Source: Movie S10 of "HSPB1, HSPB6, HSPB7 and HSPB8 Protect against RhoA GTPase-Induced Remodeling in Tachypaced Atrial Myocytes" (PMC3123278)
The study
The authors use HL-1 cells, a line derived from adult mouse atria, as a culture model of the fast beating in atrial fibrillation. Cells are electrically field-stimulated at 4 Hz (tachypacing) or at 1 Hz (control). The authors overexpress each of the ten human small heat shock proteins (HSPB1 to HSPB10) and examine calcium signals, the actin cytoskeleton and RhoA activity.

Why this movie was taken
It is one of a series with one movie per HSPB member, plus 1 Hz and 4 Hz controls. Here the cells were transfected with HSPB8 and tachypaced at 4 Hz for 8 hours. They were loaded with the calcium dye Fluo-4 (green, brighter when calcium rises) and filmed live on a spinning-disc (Nipkow) confocal with a 40x objective at 37°C, while stimulated at 1 Hz. Single panel, 200 frames. The caption states 2 ms between frames, which would make only about 0.4 s in total, so the true timing is uncertain. No clock or scale bar.

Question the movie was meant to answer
How does the calcium signal behave over time in HSPB8-overexpressing cells after tachypacing, and in which cells?

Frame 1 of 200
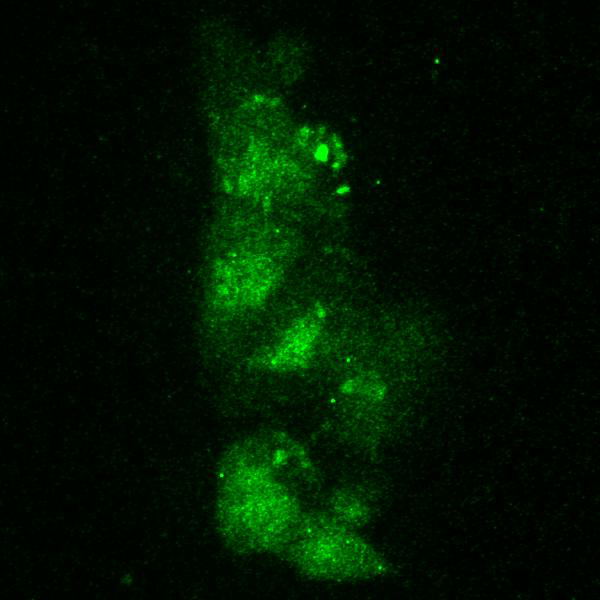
These HL-1 atrial myocytes turn each electrical stimulus into a calcium transient. In cardiac myocytes generally, depolarisation opens L-type channels, and the entering calcium triggers ryanodine receptors to release much more from the sarcoplasmic reticulum. SERCA and the sodium-calcium exchanger then clear it, while gap junctions can pass excitation between neighbours. Sustained rapid pacing is known to weaken this cycle, through loss of L-type current and damage to the contractile and actin scaffolds. HSPB8, a small chaperone that works with BAG3 in clearing misfolded proteins, might limit that damage. The test is whether cells paced for 8 hours at 4 Hz still produce transients at 1 Hz, and which cells do so.

At this moment the cluster shows low to moderate, diffuse Fluo-4 signal, strongest in a few cell bodies, including the rounded and tapered pair at the lower end. This probably represents calcium between beats, but one frame cannot separate rest from a weak or decaying transient, and unequal dye loading or thickness could explain differences between cells. The ring of intense spots beside the upper cells is more likely dye trapped in organelles or a damaged, blebbing cell than calcium release. HSPB8 itself is not labelled, so its level in each cell is unknown.

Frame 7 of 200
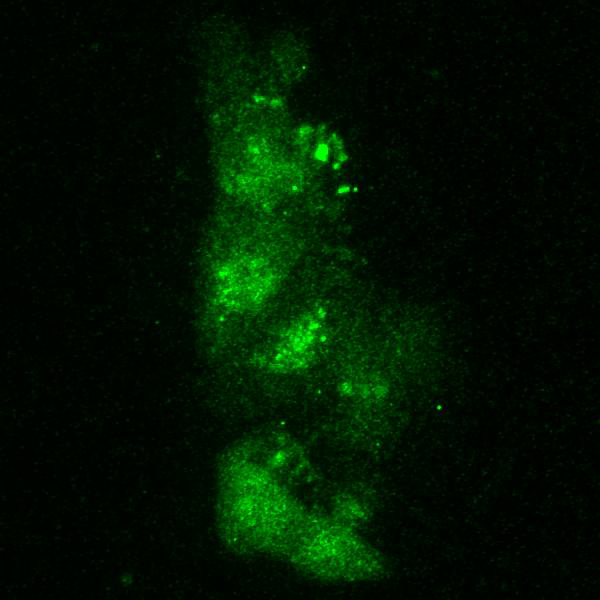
The cells have not fired a calcium transient over these seven frames. Fluo-4 stays level in every cell body, including the rounded and tapered pair at the lower end, with no shared rise or fall beyond frame-to-frame flicker. This favours a resting interval between stimuli, when SERCA and the sodium-calcium exchanger would be holding cytosolic calcium low. A slowly decaying transient is harder to exclude: at the stated 2 ms per frame only about 12 ms have passed, too short to see much decay, whereas a longer frame interval would make true rest more likely.

The intense spots beside the upper cells keep their places and brightness, which fits dye held in organelles or a damaged cell better than calcium release. The single-frame specks also occur outside the cells, so they are detector noise rather than calcium sparks. Whether these paced cells can still respond to a stimulus remains untested so far.

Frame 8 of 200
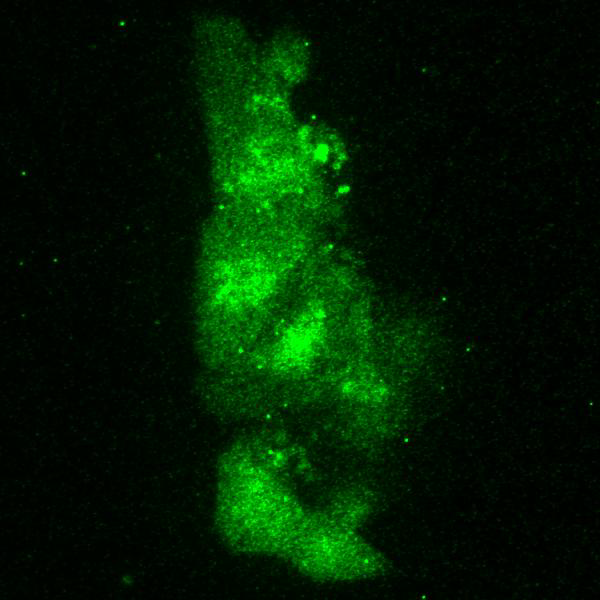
The upper and middle myocytes now fire a calcium transient. Fluo-4 rises through their whole cell bodies within one frame, including the dim cells at the top, while the background stays dark, so this is not brighter illumination. The probable cause is the 1 Hz stimulus opening L-type channels and triggering sarcoplasmic reticulum release. These cells therefore still couple excitation to calcium release after tachypacing, though this movie alone cannot credit HSPB8.

The response is uneven: the lower pair brightens only by about an eighth from an already higher level, and the faint cell at the right flank barely changes. Weaker release, higher resting calcium or different dye loading could explain this. No wavefront is resolved, so direct field excitation and fast gap-junction spread look alike here.

Cardiac transients usually take tens of milliseconds to rise, so this jump suggests frames more than 2 ms apart and strengthens the reading of earlier frames as rest. The intense spots beside the upper cells cannot be used as a control for calcium, because the brightest is already near the display ceiling and could not show a rise.

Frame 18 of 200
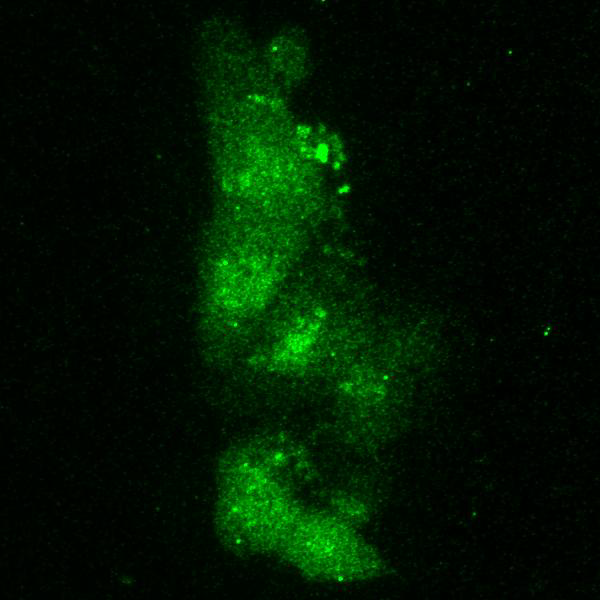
The upper and middle myocytes are now clearing the calcium they released. In cardiac cells generally, SERCA returns most of it to the sarcoplasmic reticulum and the sodium-calcium exchanger expels the rest. The fall is gradual, unlike the one-frame rise, as expected when release is brief and pumping is slower.

Recovery is not uniform, but the differences are small in this beat. The central cell with the intense core is half cleared by about frames 14 to 16, its neighbour across the dark boundary by about 15 to 18, and the cell above that one is slower still. Different pump activity, release size or dye loading could explain this. The core that stays bright probably reflects local dye or cell thickness.

The tapered lower cell behaves differently. It brightened with the beat and has kept rising, to about a fifth above its starting level, with no recovery. Its calcium is probably removed slowly or still leaking in.

A decay of about ten frames would take only 20 ms at the stated rate, implausibly fast for HL-1 cells, so the frame interval is probably longer. No clear contraction accompanies the transient.

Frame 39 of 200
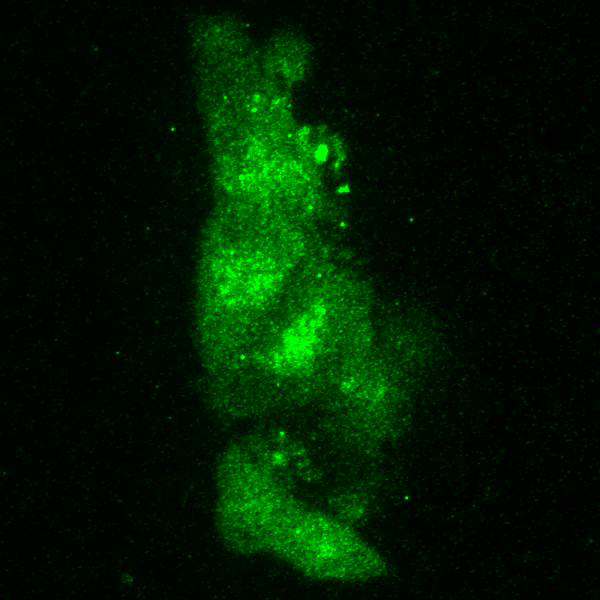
The upper and middle myocytes finish clearing the first beat and then fire a second transient. Fluo-4 keeps fading, reaching its lowest level around frames 29 to 35. It then rises through these cell bodies between frames 35 and 39, including the dim top cells and the central cell with the intense core, whose sharp flank reappears. The sarcoplasmic reticulum has therefore probably refilled enough for another large release, so these cells recover between beats after tachypacing.

The lower pair splits. The rounded cell loses about a quarter of its signal and then rises by about a fifth with the new beat, so it does cycle calcium, only on top of a falling level. The tapered cell stays at its raised plateau, with no clear recovery and hardly any new rise, as if its calcium were held high after the first beat. The faint right-flank cell hardly changes.

The beats are roughly 28 to 31 frames apart. If each follows a 1 Hz stimulus, a frame lasts about 30 to 35 ms; the stated 2 ms would imply an implausible 16 Hz or so. Spontaneous HL-1 beating cannot be excluded until more intervals are seen.

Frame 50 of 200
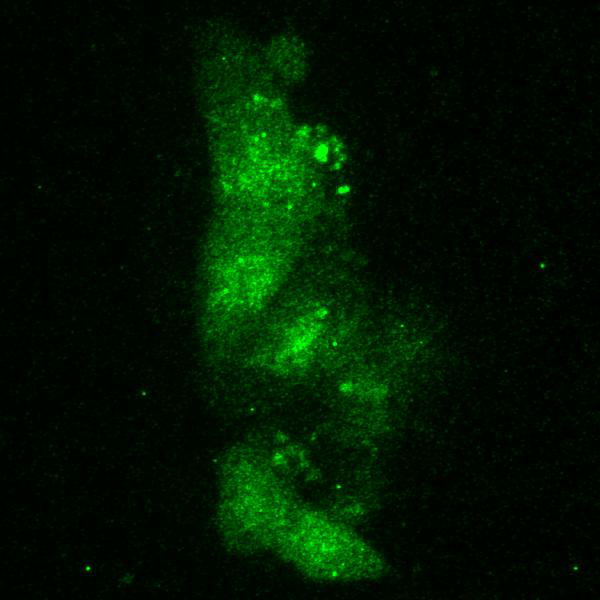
The upper and middle myocytes pass the peak of their second transient near frames 40 to 41 and then clear its calcium. The central cell with the intense core falls first, its core half cleared by about frame 44 and its flank by about 46. The lower body of the neighbour across the dark boundary is close behind, at about frame 47, while its upper end and the cell above it take until about frames 50 to 52. The top cells dim visibly by frame 50.

The central cell also led slightly in the previous beat, so faster clearance or briefer release may be a property of that cell. The neighbours seem to handle cytosolic calcium largely independently once excited; gap junctions may synchronise firing without equalising calcium. Whether HSPB8 level explains the difference cannot be judged.

The rounded lower cell loses its second-beat rise at a slower pace, and the tapered one begins to come down from its long plateau. The spots beside the upper cells keep their places, so no contraction is detectable there.

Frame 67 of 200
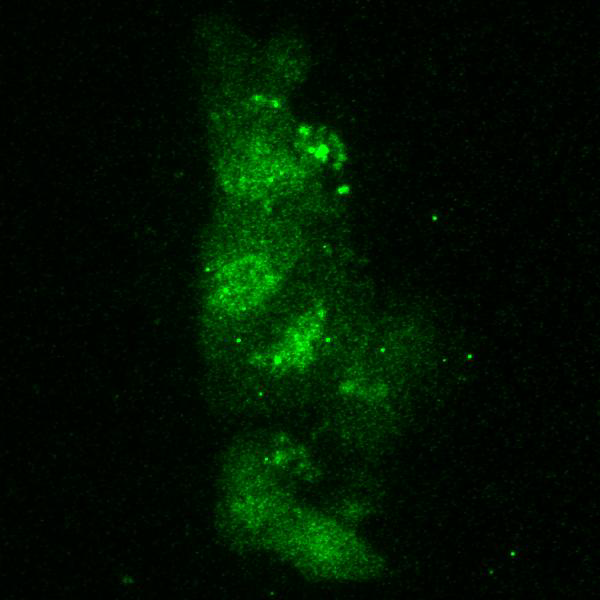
The upper and middle myocytes finish clearing their second transient and return to rest. Fluo-4 falls steadily through the slower neighbour across the dark boundary and the cell above it until about frame 62, then levels off, while the central cell, already largely recovered, changes little. The slower cells therefore do lower their calcium before the next beat. No third rise has begun; at the earlier spacing, one is due about now.

As the slower neighbour's cytoplasm fades, a brighter oval with a clear edge remains. It is probably the nucleus, where Fluo-4 often looks brighter, although a thicker part of the cell or dye binding would look the same and there is no nuclear marker.

Both lower cells lose about a fifth of their signal by frame 67. Bleaching is an unlikely cause, because the resting signal of the central and top cells under the same light has not dropped. The tapered cell is probably recovering, slowly, from the calcium rise it has held since the first beat, while the rounded cell clears a smaller transient and drifts down as well.

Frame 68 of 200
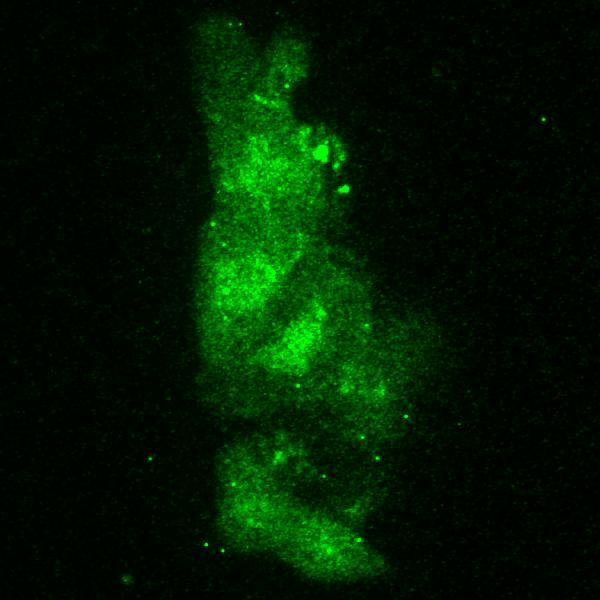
The upper and middle myocytes fire a third transient, with Fluo-4 jumping within one frame through the dim top cells, the slower neighbour and the central cell while the background stays dark. Onsets near frames 8, 37 and 68 are about 30 frames apart. This regularity fits capture by the 1 Hz stimulus, at roughly 33 ms per frame, although steady spontaneous beating could look similar.

In the slower neighbour, the oval rises in the same frame as the cytoplasm around it, only by a smaller fraction. In rat ventricular myocytes the nucleus peaks about 190 ms after stimulation against about 40 ms for the cytoplasm (PMC6373492), a lag of several frames here. The oval shows no such lag, so it may be a nucleus overlain by cytoplasm, or simply a thicker part of the cell with more steady background signal.

The rounded lower cell joins clearly this time, rising by nearly a third, and the tapered cell by roughly a seventh, so both are excited by the same beat. The right-flank cell scarcely responds.

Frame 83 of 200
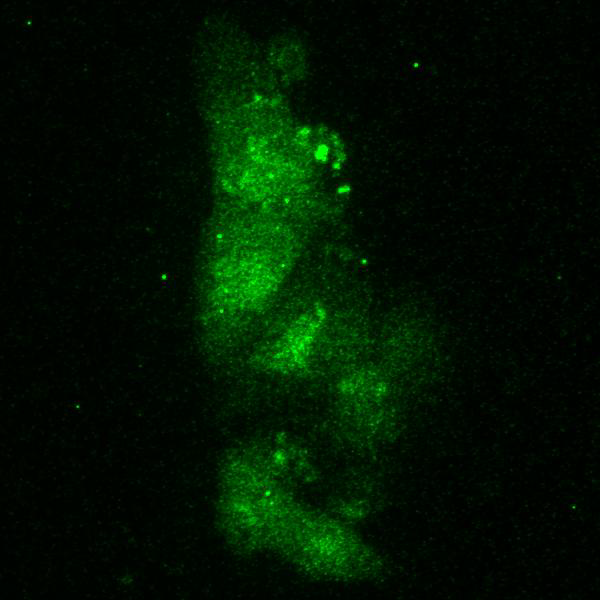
The upper and middle myocytes peak and then clear their third transient, again each at its own pace. In the central cell the flank is fullest at frames 69 to 71 and half cleared by about frame 76, leaving the bright core.

The small cell just below it does something new. Its beat-evoked rise does not simply fade: its body stays full, and its outer side goes on brightening until about frame 73, to roughly a third above its earlier peaks, before it clears. This late, local rise probably means extra release from its own sarcoplasmic reticulum after the stimulated one, or calcium entry during a prolonged action potential. No neighbour shares it.

The slower neighbour across the dark boundary needs until about frames 77 to 82 to clear half its rise, a little later after onset than in the first beat, and the cell above it is similar. Slower SERCA or exchanger activity, or longer release, could explain this.

The rounded lower cell clears only part of its rise. The tapered one falls by about a fifth, well past its level before the beat, so its long plateau is still draining.

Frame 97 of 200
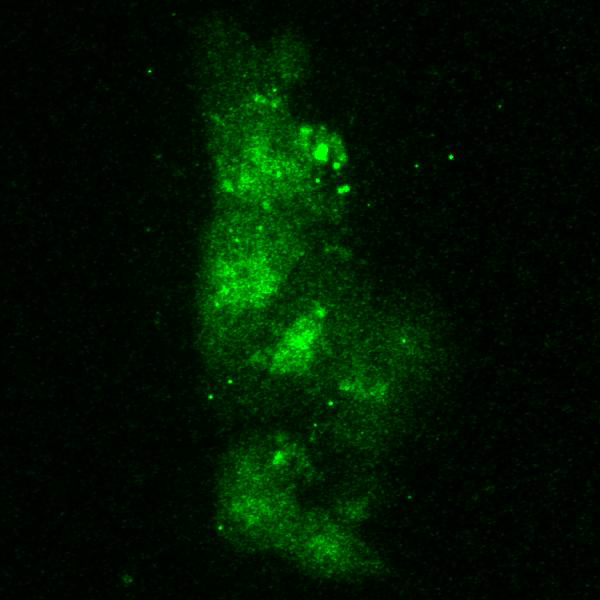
The upper and middle myocytes finish clearing their third transient and settle back to rest. The slower neighbour and the cell above it lose most of their remaining cytosolic signal by about frames 92 to 95, and the dim top cells sink toward background. The central cell, which had already recovered, changes little. This slow tail probably reflects SERCA and the sodium-calcium exchanger working on ever less calcium. The top and central cells return to the same low level as before, which argues against build-up there; the slower neighbour settles slightly higher than at the start.

The small cell below the central one also returns to its resting level, leaving mainly a bright upper band, so its extra rise was transient.

The tapered lower cell loses about another fifth, ending near half of the plateau it held after the first beat, and the rounded cell reaches its lowest level so far. Their neighbours keep a steady resting signal under the same light, so these slow falls are probably calcium or dye leaving those two cells, though a focus change limited to that end cannot be excluded.

The slightly brighter look of frame 97 lies within the regular frame-to-frame flicker, so a fourth beat, due about now, has not clearly begun.

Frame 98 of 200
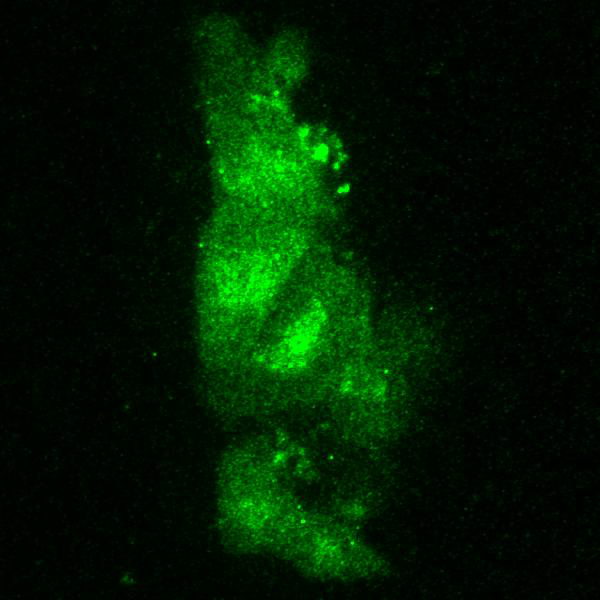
The upper and middle myocytes fire a fourth transient, so the sarcoplasmic reticulum has again reloaded enough for a large release. Fluo-4 rises within one frame through the top cells, the slower neighbour and the central cell, whose flank fills out to a sharp edge, and the small cell below it brightens too. Onsets near frames 8, 37, 68 and 98 show no skipped beat. The 1 Hz and 4 Hz control cultures filmed in the same way also beat every 30 frames; unrelated cultures would hardly share one spontaneous rate, so 1:1 capture at 1 Hz is now the strong reading. At roughly 33 ms per frame, fast conduction through gap junctions across so few cells would still look simultaneous.

Both lower cells now take part clearly. The rounded one rises by about 30% and the tapered one by about 20% in this frame, from resting levels that have fallen well below where they began. Their weak early responses therefore owed something to a high starting level. The right-flank cell still shows no rise that stands out from flicker.

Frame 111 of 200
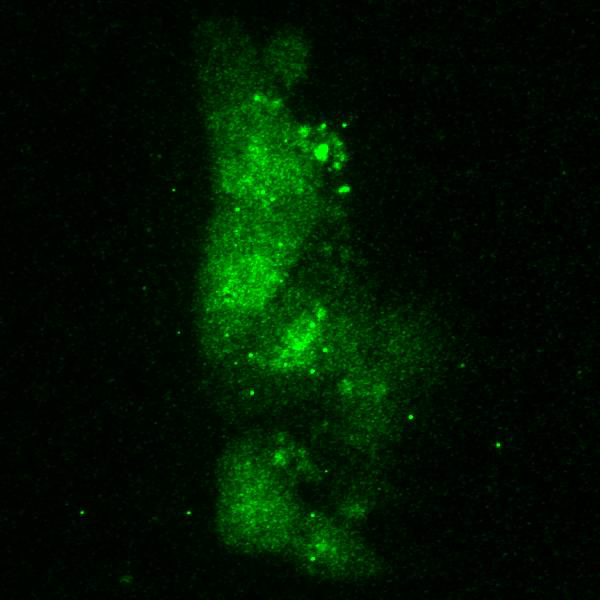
The central cell adds a second, local calcium rise to its fourth transient. Its flank peaks by about frame 101 and fades as usual, but from frame 100 Fluo-4 climbs again in the cytoplasm below the core, reaching about 1.4 times that region's level in earlier beats at frames 102 to 104 and spreading down into the dim margin beside it. The extra rise fades by about frame 109. Because it begins after the paced jump, is confined to one part of the cell and spreads over several frames, it is probably spontaneous sarcoplasmic reticulum release running as a short wave. Local entry across the membrane is possible. The shared event also shows that the dim margin belongs to the central cell.

The other cells follow the usual course. Across the dark boundary the slower neighbour is half cleared only near frames 109 to 112, about three frames later after onset than in the first beat, and the oval reappears as its cytoplasm fades. The small cell clears quickly this time, without the late rise it showed in the third beat.

The top cells also dim by frame 111, and both lower cells lose part of their rise.

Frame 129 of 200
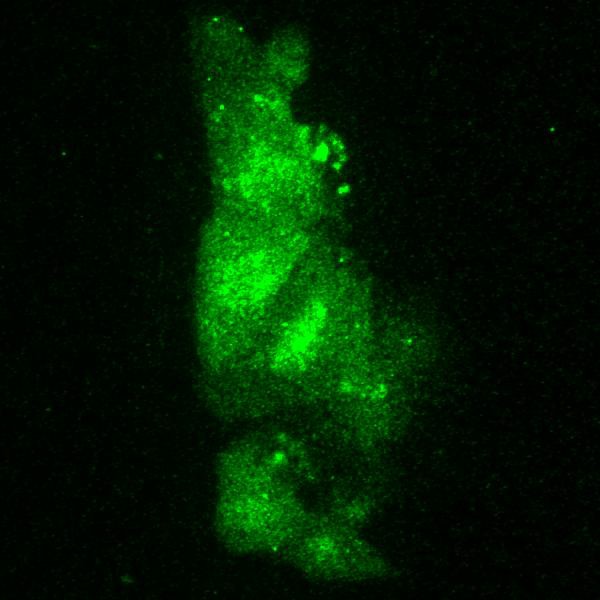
The upper and middle myocytes finish clearing their fourth beat, rest briefly, and then fire a fifth transient. The slower neighbour and the cell above it lose most of their remaining cytosolic signal by about frame 120 and stay low through frame 126. Fluo-4 then rises through both of them, the top cells and the central cell, whose flank again has a sharp edge. This onset, at about frame 128, keeps the 30-frame rhythm, so five beats have come without a skip. Nor is there an obvious strong-weak alternation, which can appear when sarcoplasmic reticulum reloading falls behind.

The central cell's margin fills with its flank and core, as expected if they are one cell, and its extra release has left no raised resting level. The slower neighbour differs: its resting and peak signals have both crept up by similar proportions since the start, more clearly at its upper end. Rising calcium could do this, but so could a slow change in shape or focus.

The rounded lower cell rises by about a third from its low resting level and the tapered one by about a fifth, so both respond. The right-flank cell scarcely does.

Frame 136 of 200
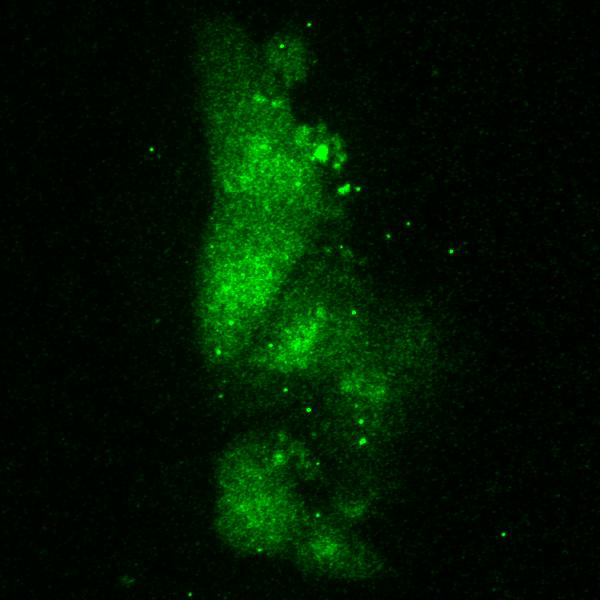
The upper and middle myocytes reach the peak of their fifth transient and begin clearing it, with the central cell leading again. Its core is brightest around frames 129 to 130 and shrinks from frame 131. Its flank is half cleared by about frame 135, so the sharp outer edge dissolves. No second rise appears below the core, so the extra release of the fourth beat was not repeated.

Across the dark boundary, the slower neighbour stays bright through frame 134 and has dimmed only modestly by frame 136. The gap between the two is no longer small: the central cell clears as fast as it did in the first beat, whereas the neighbour's body has slowed with nearly every beat since. That trend fits falling SERCA or exchanger activity, a growing sarcoplasmic reticulum leak or longer release in this one cell.

The dim margin beside the core fades early, in step with the rest of the central cell.

The top cells also dim by frame 136. The rounded lower cell has lost very little of its rise and the tapered one somewhat more, so recovery is slow in the rounded cell.

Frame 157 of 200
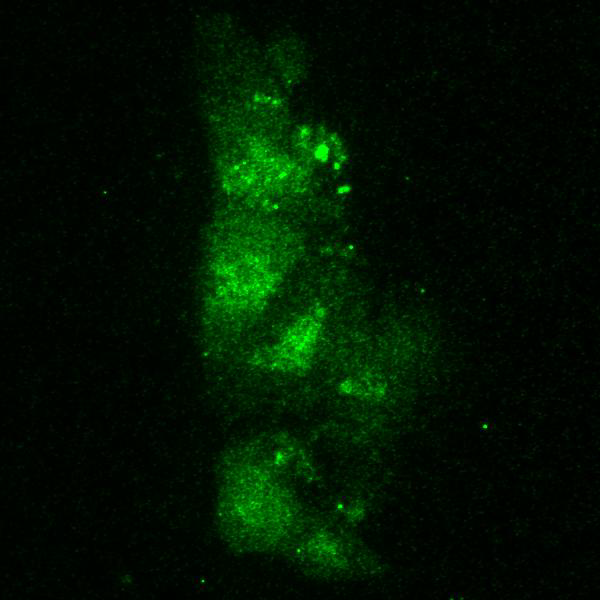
The upper and middle myocytes finish clearing their fifth transient and return to rest. The slower neighbour and the cell above it lose most of their remaining cytosolic calcium between about frames 139 and 150, then change little to frame 157. The top cells also sink toward background. The central cell, already recovered, keeps its sharply bounded core. No sixth rise has begun, and at the 30-frame rhythm one is due almost immediately.

The top and central cells rest where they did at the start, so five beats have not loaded them with calcium. The slower neighbour rests some 10 to 20% higher than at the start, which together with its slowing decay suggests that its calcium is less well controlled, though shape or focus could raise the level too.

As cytoplasm fades, a dim band separates the slower neighbour from the cell above, and each is left with its own bright patch. The upper patch, like the neighbour's oval, is probably a nucleus or a thicker region where Fluo-4 is brighter. Two such patches support reading these as separate myocytes that fire together.

The rounded lower cell falls by about 15%, but stays above its earlier lowest level; the tapered one returns to its low rest.

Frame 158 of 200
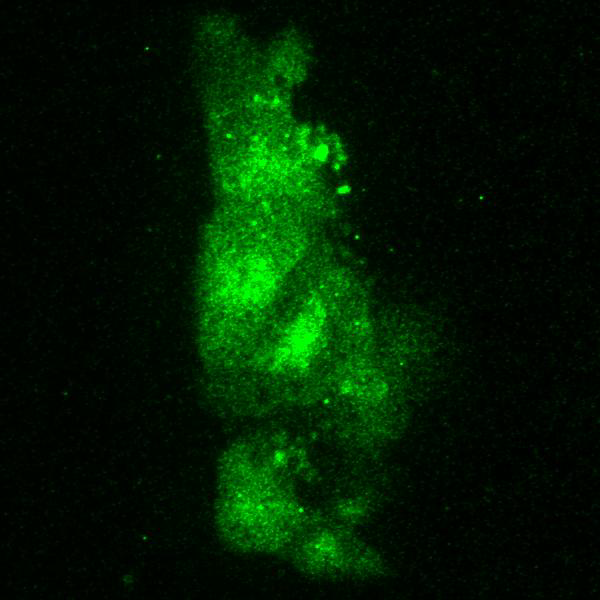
The upper and middle myocytes fire a sixth transient, on schedule about 30 frames after the fifth and again within a single frame. One-to-one firing has therefore held for every expected beat, as 1 Hz capture would predict, and the sarcoplasmic reticulum still reloads enough for a large release.

Calcium fills the dim band between the slower neighbour and the cell above it, so that gap at rest was mostly low-calcium cytoplasm rather than empty space. The central cell's flank regains its sharp edge as its core brightens, and its thin margin below the neighbour fills with them. Flank and core complete about the same share of their rise in the onset frame, so the core does not lag the rest of the cell. The small cell below brightens around its upper band, supporting its participation.

The rounded lower cell rises by about a fifth and the tapered one by about a quarter, so the whole lower pair follows this beat. The right-flank cell barely changes.

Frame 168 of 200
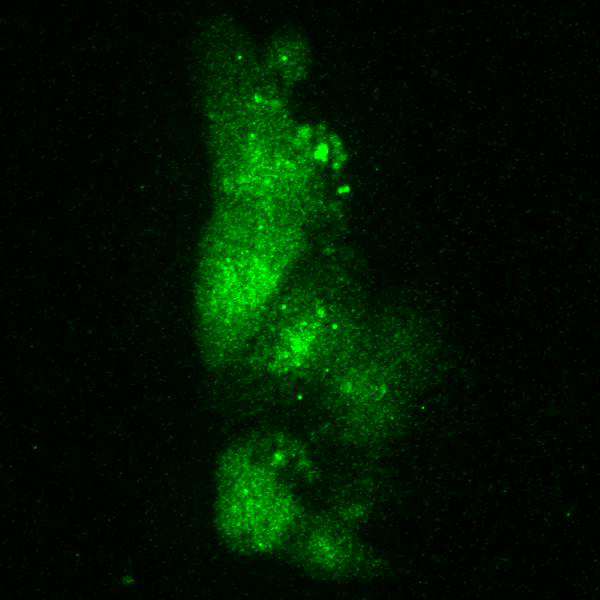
The upper and middle myocytes sustain their sixth transient and begin clearing it, and the central cell again leads. Its core is broadest near frames 159 to 161, then its flank fades, to half by about frame 165, with about a quarter of the rise left at frame 168. The slower neighbour has barely dimmed by then. It now takes roughly twice as long as the central cell to clear half its rise, so the gap between them has kept widening.

The small cell below repeats the behaviour of the third beat. Its body is still filling at frames 161 to 165, and its outer side peaks near frame 164, well after the paced onset, before it dims. Extra release of its own is the probable cause, and its recurrence makes focus a poor explanation.

The rounded lower cell now fails to recover. After its abrupt rise at frame 158 it goes on climbing to about 40% above its previous resting level by frame 163 and stays there through frame 168, while the tapered cell beside it starts to fall normally. Removal has probably been overtaken by continuing release or entry in that one cell.

